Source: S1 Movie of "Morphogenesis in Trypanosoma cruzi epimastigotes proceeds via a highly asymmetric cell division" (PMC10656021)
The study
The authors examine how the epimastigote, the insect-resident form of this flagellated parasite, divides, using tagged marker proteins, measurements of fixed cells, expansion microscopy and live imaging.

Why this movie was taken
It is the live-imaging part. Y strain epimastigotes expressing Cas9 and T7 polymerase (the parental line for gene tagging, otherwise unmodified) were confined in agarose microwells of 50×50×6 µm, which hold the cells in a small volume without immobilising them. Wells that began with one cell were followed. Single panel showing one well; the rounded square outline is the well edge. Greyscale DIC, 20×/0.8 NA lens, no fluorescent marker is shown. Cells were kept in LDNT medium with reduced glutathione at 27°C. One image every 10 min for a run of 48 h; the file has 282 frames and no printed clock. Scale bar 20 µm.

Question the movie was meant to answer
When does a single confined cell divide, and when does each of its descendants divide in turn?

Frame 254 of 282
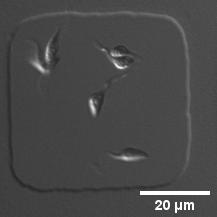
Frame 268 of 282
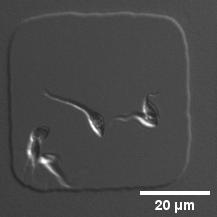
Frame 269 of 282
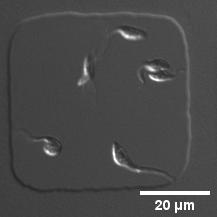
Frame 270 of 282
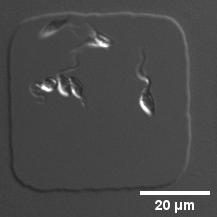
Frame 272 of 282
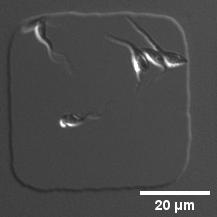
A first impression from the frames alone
A third-round cleavage lasts hours while its paired cells keep swimming. Seen: cells with two flagella and clefts appear by about 40 h. A compact pair then recurs at frames 254, 257, 268, 269 and 274, up to about 46 h 10 min, moving across the well. Earlier cleavages took about 50-80 min. Inference: furrowing starts on time but final abscission is slowed or fails, which separates furrow progress from release. Spent medium, light dose or crowding are possible causes. Released sisters that stay stuck are an alternative.

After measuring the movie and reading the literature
Two late-dividing parasite pairs stay together for hours
In one tiny well, two of five Trypanosoma cruzi cells began to split at about 40 hours, and two pairs of bodies then stayed together for about six hours, while other divisions in the same well came apart in roughly one to two hours; whether a bridge or mere stickiness held them is not known.

What cannot be tested comes first. Nothing in this movie labels a bridge, and cells swim too far in ten minutes to be followed one by one. The claim is therefore about two doublets in one well, and the mechanism is open.

At frames 241-243, two of five epimastigotes carry a cleft at once. From 247 the well repeatedly shows three single cells and two doublets: one compact and flank to flank, the other tail to tail, hinging from a line to a V and often blurred. Both are recognisable at 279, about six hours later; the last three frames cannot be assigned.

I tested this by counting separated groups of bodies. At the two higher thresholds all cells appeared free in 33-35 of 44 two-cell frames, 10-14 of 36 four-cell frames and 5-6 of 14 five-cell frames, but in 0 of 28 frames from 244-271 and 0 of 11 after that. At lower thresholds up to 8 of 28 frames reached seven, but those settings also overcount known cells, so the test is supportive, not decisive; crowding also lowers free counts.

The same well gives the comparison. Five other divisions separated: four within about 50-70 min and one within 80-130 min. One was a third-round division just before the clefts (222-227), and one fell inside the doublets' window (272-280). A cause acting equally on every cell, such as spent medium or light, does not fit; an effect on some cells only remains possible.

The main evidence against the first reader's inference is also here. After the first division, sisters that had been 31 and 28 um apart touched in 15 of 17 frames, against about 9% by chance, and tail-to-tail contacts recur between cells later. Contact and shape alone therefore do not prove a tether. Those contacts broke; the late doublets were not seen to break. I put prolonged attachment after furrowing at about 50% and adhesion of released sisters at about 35%, with the compact doublet the weaker of the two cases.

The source paper plots only first and second daughter divisions, calls divisions unimpeded to 48 h, and estimates 1.5 h for the whole two-nucleus stage. It names the posterior punctum as the last link between daughters. T. brucei daughters are known to stay bridged, 24.5 min in one example, and bloodstream forms re-enter the cycle while joined. What would be new is the hours-long duration in T. cruzi beside completed divisions. Faster imaging with a membrane or tubulin label, in more wells, would decide.

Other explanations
(1) Released sisters that adhere or keep meeting, about 35%. FOR: after division 1 the cells were fully apart at 91 (31 um) and 99 (28 um), yet touched in 15/17 frames of 91-107 and 13/44 of 108-151 (visual scoring); chance of centroids under 8 um apart is 9% from independent single-cell positions. Tail-to-tail contacts recur among cells in the 3-, 4- and 5-cell eras too (e.g. 174, 192, 197, 232), so the P2-like shape alone does not prove a bridge. AGAINST: early contacts broke in 2 of 15 frames and later ones more often; at 0.13 per frame, 32 unbroken frames has probability about 0.01 per doublet, but this rests on only two exits and is rough. P1 may be this rival even if P2 is not.
(2) Different cells forming pairs by chance, about 7%. AGAINST: P1 + P2 + three singles recurs with constant shapes.
(3) Well-wide exhaustion, light or crowding as sole cause, about 5%. AGAINST: completions at 222-227 and 272-280.
(4) DIC, focus or segmentation artefact, about 3%. AGAINST: two bodies and two flagella resolved in many frames; blur limits P2.

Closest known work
Nearest, opened: PMC4159584. T. brucei daughters stay joined by a posterior cytoplasmic bridge before abscission, 24.5 min in one movie, twisting while joined; bloodstream forms often re-enter the cell cycle before abscission. Same: joined pre-abscission stage. Left as new, if the attachment reading holds: T. cruzi epimastigotes, hours rather than minutes in two doublets, with completed divisions in the same well.
PMC8797261, opened: T. brucei microwells; at most 40 min in control cells, against 835 min without a productive division in TOEFAZ1-depleted cells. Differs: knockdown, posterior-initiated furrow.
PMC6336821, not opened (title and abstract opening): TcHMGB overexpression impairs cytokinesis.
PMC10656021, source, opened: no such delay reported in what was read.

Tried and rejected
Plain blob counts split DIC bodies, so they were replaced by merged-group counts over 12 settings: clean at thresholds 20-24, overcounting at 12-16. Contact as proof of attachment: rejected, because released sisters re-touch. Tail-to-tail shape as proof of a bridge: rejected, because such contacts also occur between cells at other times. General slowdown of all late divisions: rejected by 222-227 and 272-280. Tracking identities, and fate at 280-282: not possible.

